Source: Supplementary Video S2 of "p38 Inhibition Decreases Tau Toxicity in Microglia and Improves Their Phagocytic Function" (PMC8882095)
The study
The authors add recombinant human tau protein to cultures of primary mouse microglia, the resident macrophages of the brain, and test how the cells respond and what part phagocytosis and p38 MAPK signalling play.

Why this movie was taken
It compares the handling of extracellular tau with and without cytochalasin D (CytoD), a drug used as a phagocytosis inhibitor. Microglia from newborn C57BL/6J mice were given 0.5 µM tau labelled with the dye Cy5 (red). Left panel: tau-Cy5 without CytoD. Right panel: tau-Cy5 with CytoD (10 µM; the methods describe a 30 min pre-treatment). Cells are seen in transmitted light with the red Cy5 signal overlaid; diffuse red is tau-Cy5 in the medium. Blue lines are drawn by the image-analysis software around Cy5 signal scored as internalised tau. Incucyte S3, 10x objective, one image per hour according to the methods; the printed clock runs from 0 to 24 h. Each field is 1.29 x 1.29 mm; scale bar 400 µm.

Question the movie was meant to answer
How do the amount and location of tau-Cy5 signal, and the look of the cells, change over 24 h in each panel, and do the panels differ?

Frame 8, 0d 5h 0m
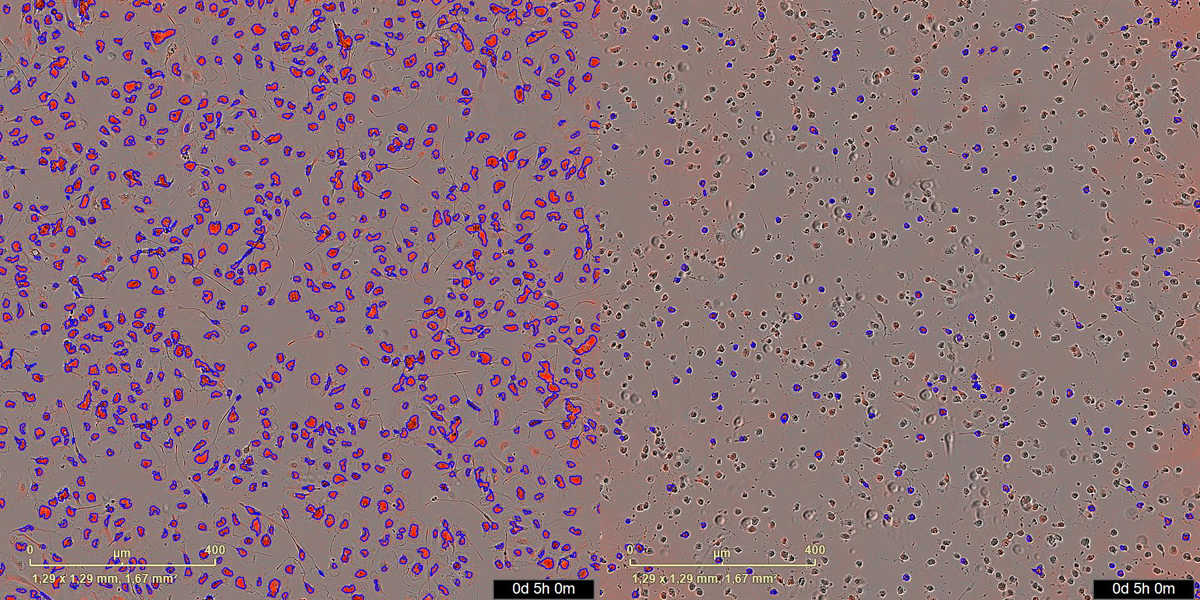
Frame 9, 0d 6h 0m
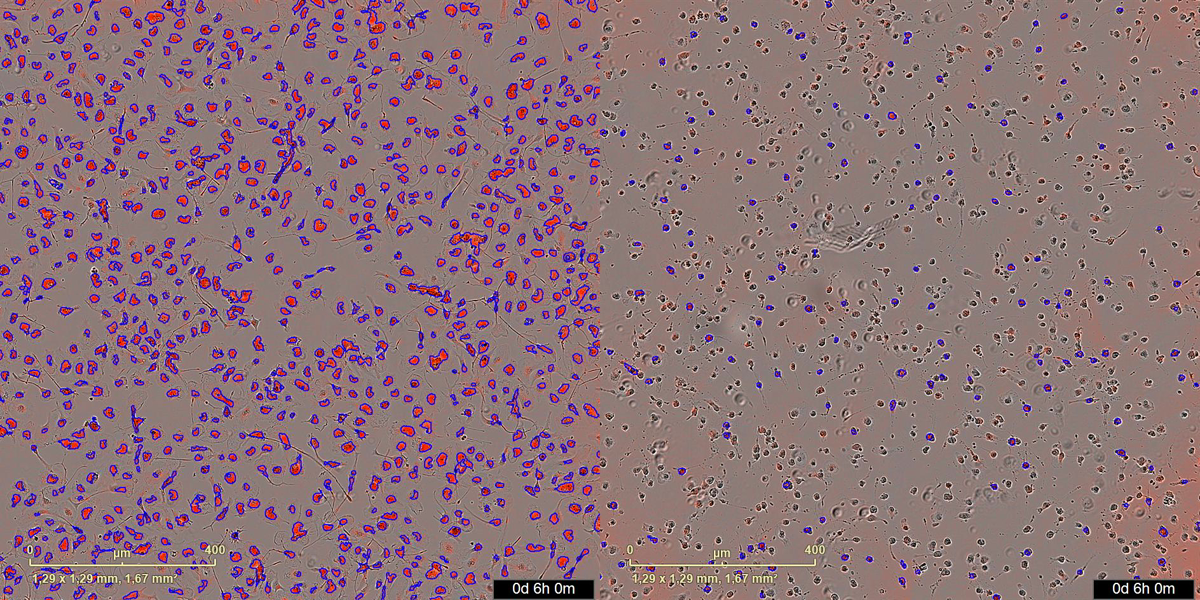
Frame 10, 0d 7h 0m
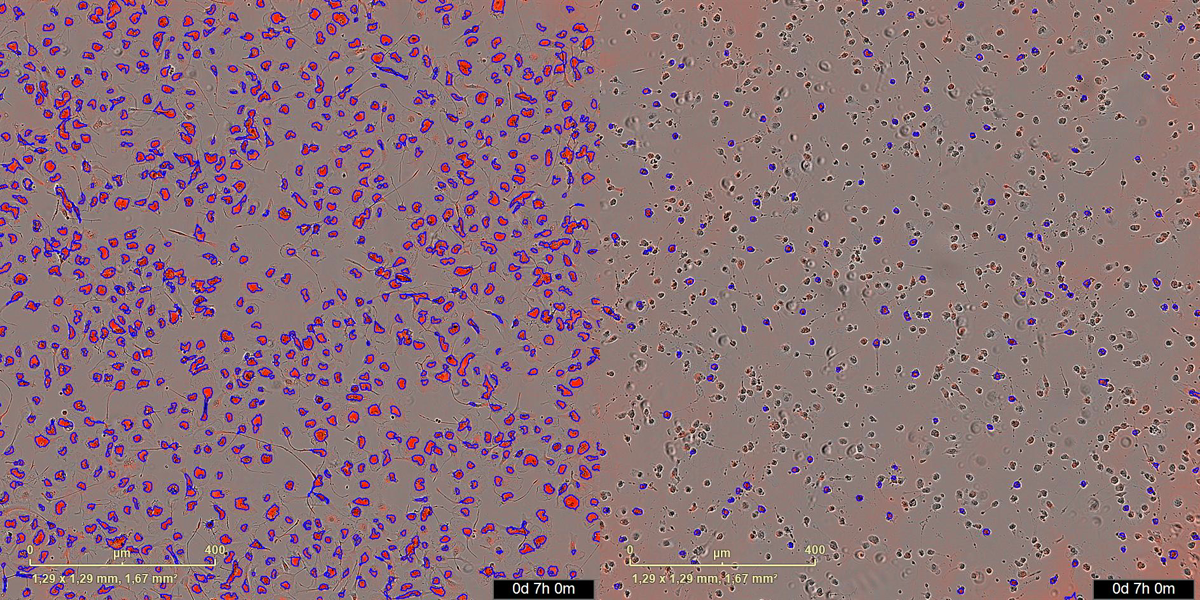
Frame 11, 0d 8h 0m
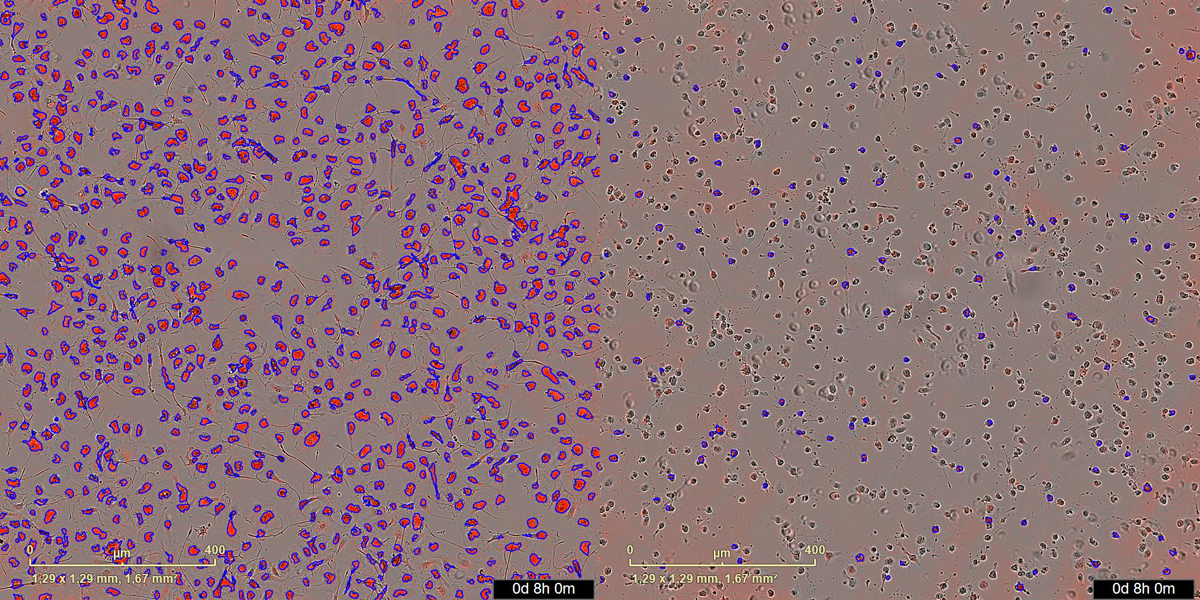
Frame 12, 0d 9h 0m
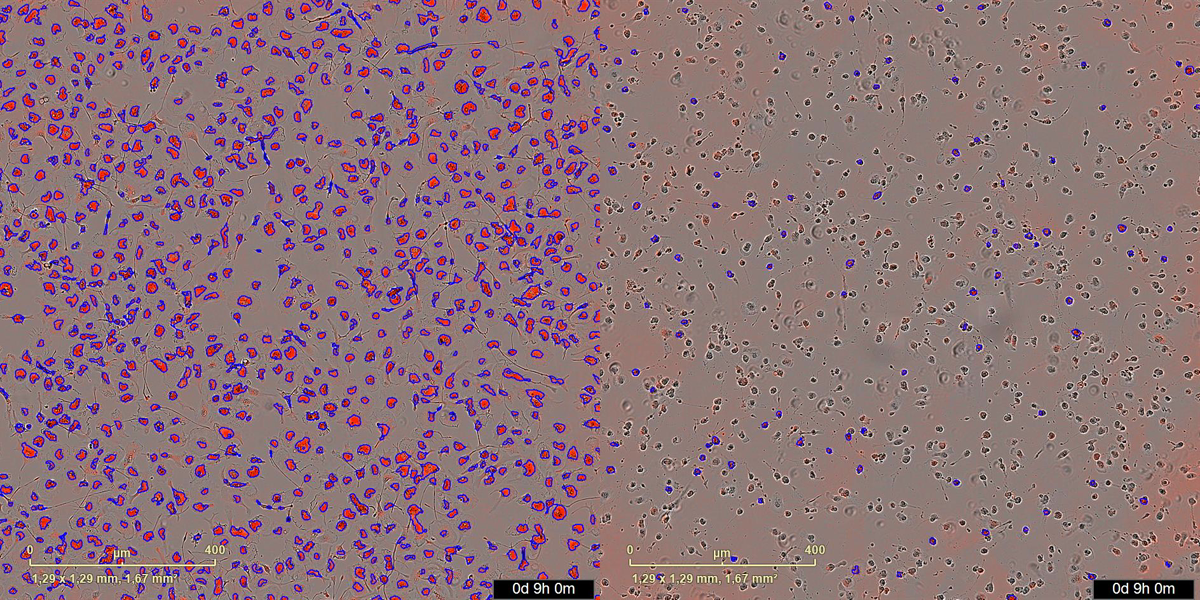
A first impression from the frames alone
Cell-associated tau rises, falls and rises again when actin is disrupted. Seen: scored cells climb to about 160 at 5 h, fall to about 40 around 14 h (the close-up region is sparsest near 15 h), then return to the low nineties by 24 h. Never-scored cells follow both turns in brightness, and the untreated culture shows no matching course. Known: CytoD disrupts actin-dependent uptake, while some endocytosis, recycling and surface binding can continue. Inference: early binding or slow endocytosis may be followed by release or detachment, then by a second process such as compensatory actin-independent uptake, drug loss, or dye sticking to deteriorating cells. A slow focus or background change in this well could mimic it.

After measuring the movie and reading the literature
Residual tau signal dips and returns under CytoD
When actin is blocked, the small amount of tau signal still seen on or in mouse microglia rises for about five hours, dips by about 14 hours and climbs again by 24 hours; the paper's own graph already shows this wave, without comment.

Cytochalasin D leaves microglia rounded and removes most, not all, of the tau-Cy5 signal. What causes the remaining signal to rise, fall and rise is untested: no quenching, wash, re-dosing or raw Cy5 exists here, and the 5 h peak cannot be linked cell by cell to later frames because the field jumps and f8-f9 do not register.

The wave itself is there. In one CytoD field, contoured objects number 152 at 5 h, 38 at 14 h and 91 at 24 h, while the untreated field stays near 630-725. Detected cells drop from 646 to 411, but the scored fraction goes 0.22, 0.07, 0.20, falling in 16 of 16 tiles and then rising in 16 of 16.

Cells followed individually agree. From 37 min to 4 h, scored cells go from 0 to 55 of 274. From 8 to 14 h, they go from 55 to 21 of 208, with 38 lost and 4 gained. From 14 to 24 h, they go from 21 to 63 of 226, with 52 gained and 10 lost. Contours disappear from cells that stay in place. The late brightening is broad: 173 of 216 matched cells, and 72 of 78 never-scored cells.

The fall is the weaker turn. Raw red drops only from 20.3 to 18.3, in 124 of 203 cells (p = 0.004). In the smaller set followed throughout, it was not significant (p = 0.10), and it was absent in 38 cells with steady haze, although a larger steady-haze set did fall (54 of 84, p = 0.02). The fixed threshold turns a small loss into a large drop in count.

Medium haze rises to 12 h and then falls, an obvious suspect. It fails the test: haze rose in only 8 of 16 tiles during the fall, and its change does not follow the change in score (rho 0.08). Transmitted-light sharpness does not rebound.

Inferred, not shown: CytoD-resistant binding or endocytosis, net loss from brighter cells, then dye gain in a deteriorating culture or through a leaking block. CytoD wells gain Cytotox signal with or without tau, but dying cells are too few to explain the early peak.

The authors already plot this. Fig. 2C has a CytoD maximum at 6-7 h, minimum at 14-17 h and slight return, n = 4; the text says only that uptake was prevented. The curve is highest at 0 h, so its mask also catches non-uptake signal. The nearest outside paper, PMC5896171, shows CytoD-sensitive tau entry in neurons over 3 h, without this wave. New here is only the per-cell and tile check; interest is low.

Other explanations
Medium haze/threshold. For: field background rises 18.8 (3 h) to 21.5 (12 h) and returns to 18.7, and haze fell in 16 of 16 tiles during the late rise. Against: haze already rises from 3 to 7 h while the count is still climbing; it rose in only 8 of 16 tiles during the fall, the other 8 tiles lost scored fraction too, and change in haze does not correlate with change in score (rho 0.08 and 0.04). About 15% as main cause of the fall, 10% of the late rise.
Focus drift. Against: transmitted-light texture declines from 10.7 to 8.0 without rebound. Fluorescence focus unknown. About 10%.
Field displacement. For: it coincides with the peak. Against: most of the fall, 120 to 38, lies in f11-f17, which register. About 5%.
Cell loss alone. Against: scored fraction and retained cells show the fall. About 5%.
Dye in dying cells. For: CytoD wells gain Cytotox area with or without tau. Against: scored density at 5 h is about 91 per mm2 against about 20 Cytotox objects per mm2 (eye-read Fig. 2I), and 72 of 78 never-scored cells brighten late. Not the early peak; possible part of the late rise.
Compensatory uptake or drug loss: untested, about 25% for the late rise.
Release to medium: haze rises during part of the fall but unevenly; untested, about 20%.

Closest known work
PMC8882095 (source; passages and figures opened): same experiment, same wave in Fig. 2C. Left as new: only the cell-by-cell and tile check in one field.
PMC5896171 (opened, passages): in human neurons monomeric tau enters by a fast dynamin-dependent and a slower actin-dependent phase; 1 uM CytoD cuts monomer-positive objects by 95% at 3 h, aggregated tau little affected. Same: CytoD and kinetic phases. Differs: neurons, 3 h, no fall and return.
PMC12262714 (opened, passages): iPSC microglia take up and clear monomeric and fibrillar tau with different kinetics. Differs: no CytoD result in the passages read.
PMC13053939 (opened, passages): iPSC microglia secrete tau after a 16 h pulse and 24 h chase. Differs: no CytoD time course in the passages read.
Six searches (openings of abstracts only) returned no rise-fall-rise of tau in microglia under CytoD.

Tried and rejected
Haze as driver of the dip: rejected as main cause by the tile test, reversing a first impression that it deepened the dip. Linking peak cells to later frames: failed at f8-f9 even with a 450 px search; the persistence values for f6-f11 in a check were discarded. Focus as sole cause: no rebound in texture. DMSO per-cell comparison: too few unscored cells left. Other movies: S3 tau wells' background falls steadily (29 to 15 with CytoD), so a 12 h haze bump is not general, and Cytotox red cannot test Cy5. All red values are display values.

